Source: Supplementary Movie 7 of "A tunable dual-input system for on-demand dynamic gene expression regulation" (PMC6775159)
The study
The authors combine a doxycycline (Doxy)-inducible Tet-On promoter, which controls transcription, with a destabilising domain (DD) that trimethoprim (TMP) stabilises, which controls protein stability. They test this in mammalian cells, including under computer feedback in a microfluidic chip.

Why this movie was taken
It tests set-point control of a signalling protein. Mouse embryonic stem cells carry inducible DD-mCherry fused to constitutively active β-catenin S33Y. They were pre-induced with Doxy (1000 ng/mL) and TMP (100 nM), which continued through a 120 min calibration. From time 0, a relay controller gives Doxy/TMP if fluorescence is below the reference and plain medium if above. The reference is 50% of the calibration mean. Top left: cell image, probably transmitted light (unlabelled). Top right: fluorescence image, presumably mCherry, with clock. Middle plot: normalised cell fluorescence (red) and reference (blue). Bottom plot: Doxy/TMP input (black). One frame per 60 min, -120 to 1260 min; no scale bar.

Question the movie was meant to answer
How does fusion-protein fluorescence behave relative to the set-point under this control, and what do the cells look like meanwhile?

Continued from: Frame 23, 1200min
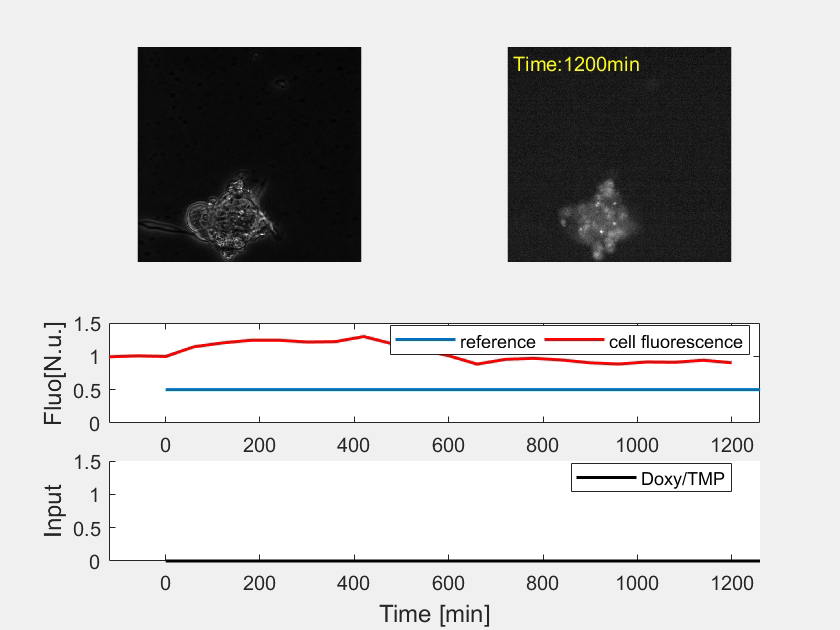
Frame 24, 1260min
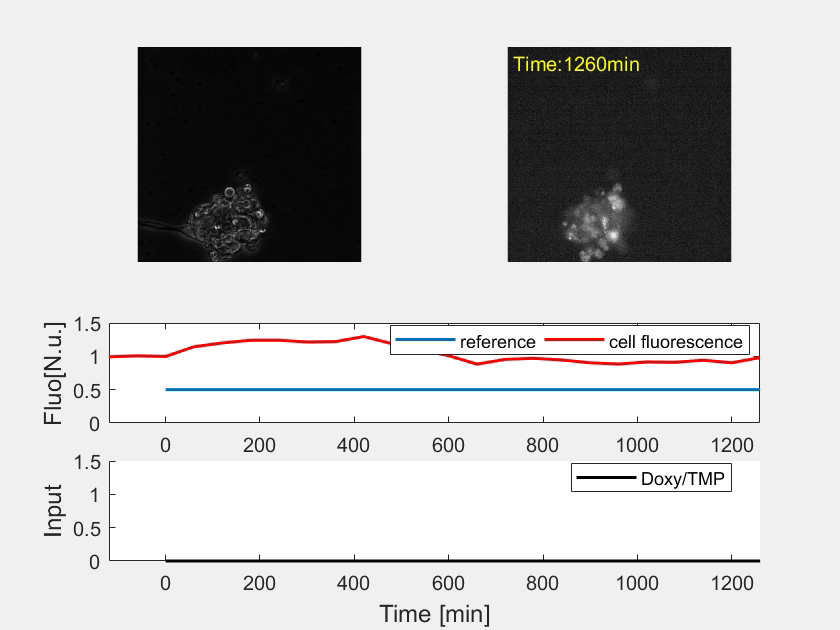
The colony ends the run with about as much fusion signal per cell area as during calibration: normalised mCherry rises from about 0.91 to 0.98, after 21 h without Doxy and TMP. Its mCherry-positive area is about one and a half times larger than at calibration, so the summed signal is also about one and a half times higher. Persistence alone would not produce that gain; early maturation, or continued synthesis from residual drug or leak, must have added to it. Because the level never fell below 0.5, the relay never gave the drugs again, so re-induction is untested in this colony. The final rise, similar in size to the 660-720 min rebound, probably reflects contraction of the dim outline rather than new synthesis, since the summed signal does not change in this hour.

The cells lose their smooth left swelling and the colony contracts around its base, while the long process remains attached. Separate spheres now line the top and bottom, and mCherry gathers in bright clumps along the right flank and in most of these bodies, although the largest sphere at the top is nearly empty of it. Rounded, shrunken cells concentrate the protein they hold, and dying cells may degrade it poorly. This strengthens the case for fragmentation and apoptosis, but death and its cause remain unproven.

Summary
Two drugs set the fusion level in these mouse embryonic stem cells: Doxy drives transcription, and TMP shields the destabilising domain from the proteasome. S33Y removes a phosphorylation site used in normal β-catenin destruction, so withdrawing both drugs should lower the pool. The same group describes such a line as made in β-catenin-null cells (PMC8804270); if it is the one shown, the fusion is the cells' only β-catenin. During calibration (-120 to 0 min) the colony held mCherry near 1. The relay then kept both drugs off for the whole run. Signal per area nevertheless rose to about 1.24 by 180 min and peaked near 1.30 at 420 min. It fell to about 0.88 by 660 min, then stayed between about 0.88 and 0.98 until 1260 min. The colony's mCherry-positive area meanwhile grew about 1.5-fold. Its summed, background-corrected signal rose about 1.4-fold by 420 min and never fell clearly afterwards, so the drop in signal per area after 420 min reflects spreading more than protein loss. The colony was compact and remodelling until about 360-420 min, when spheres appeared at its edge. It had extended a long process by 600 min, carried clusters of mCherry-bearing bodies by 840 min, and became ragged and knobbly by 1200-1260 min, suggesting stress and probably some cell death.

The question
Fusion-protein fluorescence stayed above the 0.5 set-point throughout, ending near 0.98, so control to the reference was not achieved within 21 h. The relay's decisions were correct, because the signal was always too high (180, 420, 840 and 1260 min frames). Background does not hide a fall: after subtracting it, signal per area stays close to its calibration level. Companion runs show that clearance can work on this platform. In Supplementary Movie 8, presumably the same fusion, signal fell to 0.5 by about 540 min and the drugs were then given again; in Supplementary Movie 3, apparently DD-mCherry without β-catenin, it reached 0.5 by about 180 min. The failure is therefore particular to this run, perhaps through incomplete medium exchange, residual or leaky synthesis, or slow clearance in this colony. The input plot as labelled does not show whether plain medium reached these cells. Meanwhile the cells changed from a tight colony to a larger, then fragmented-looking group. The movie answers clearly what the measured signal and cell shape did, but re-induction and regulation around the reference were not seen. This is one colony, without a continuously induced control.

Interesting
First, fusion signal rose for hours after withdrawal. Compaction cannot explain it, because both the area and the summed signal increased. Delayed maturation and leftover mRNA could explain the early part; the later rise to 420 min points to continuing synthesis. Confidence is moderate for net gain of mature mCherry, low for its source. A constitutive reference fluorophore, cycloheximide at washout and a dye reporting medium exchange beside the colony would separate these.

Second, mCherry shifted from broad patches and contact-like lines to puncta while its level plateaued. A stable pool might sit in lysosomes, where mCherry can accumulate after cleavage from its partner (PMC10085801), at junctions or in condensed cells. Confidence is low for any one site. Co-imaging LysoTracker and E-cadherin, with immunoblots for intact fusion versus free mCherry, would test this.

Third, the colony extended, partly withdrew and re-extended a long process, then became knobbly with many mCherry-bearing spheres. This could be edge-cell migration followed by apoptosis or extrusion, caused by β-catenin activity, phototoxicity or culture conditions. Confidence is moderate for stress, low for cause. Annexin V or caspase-3 reporters, with uninduced, DD-mCherry-only and unilluminated controls, would help.

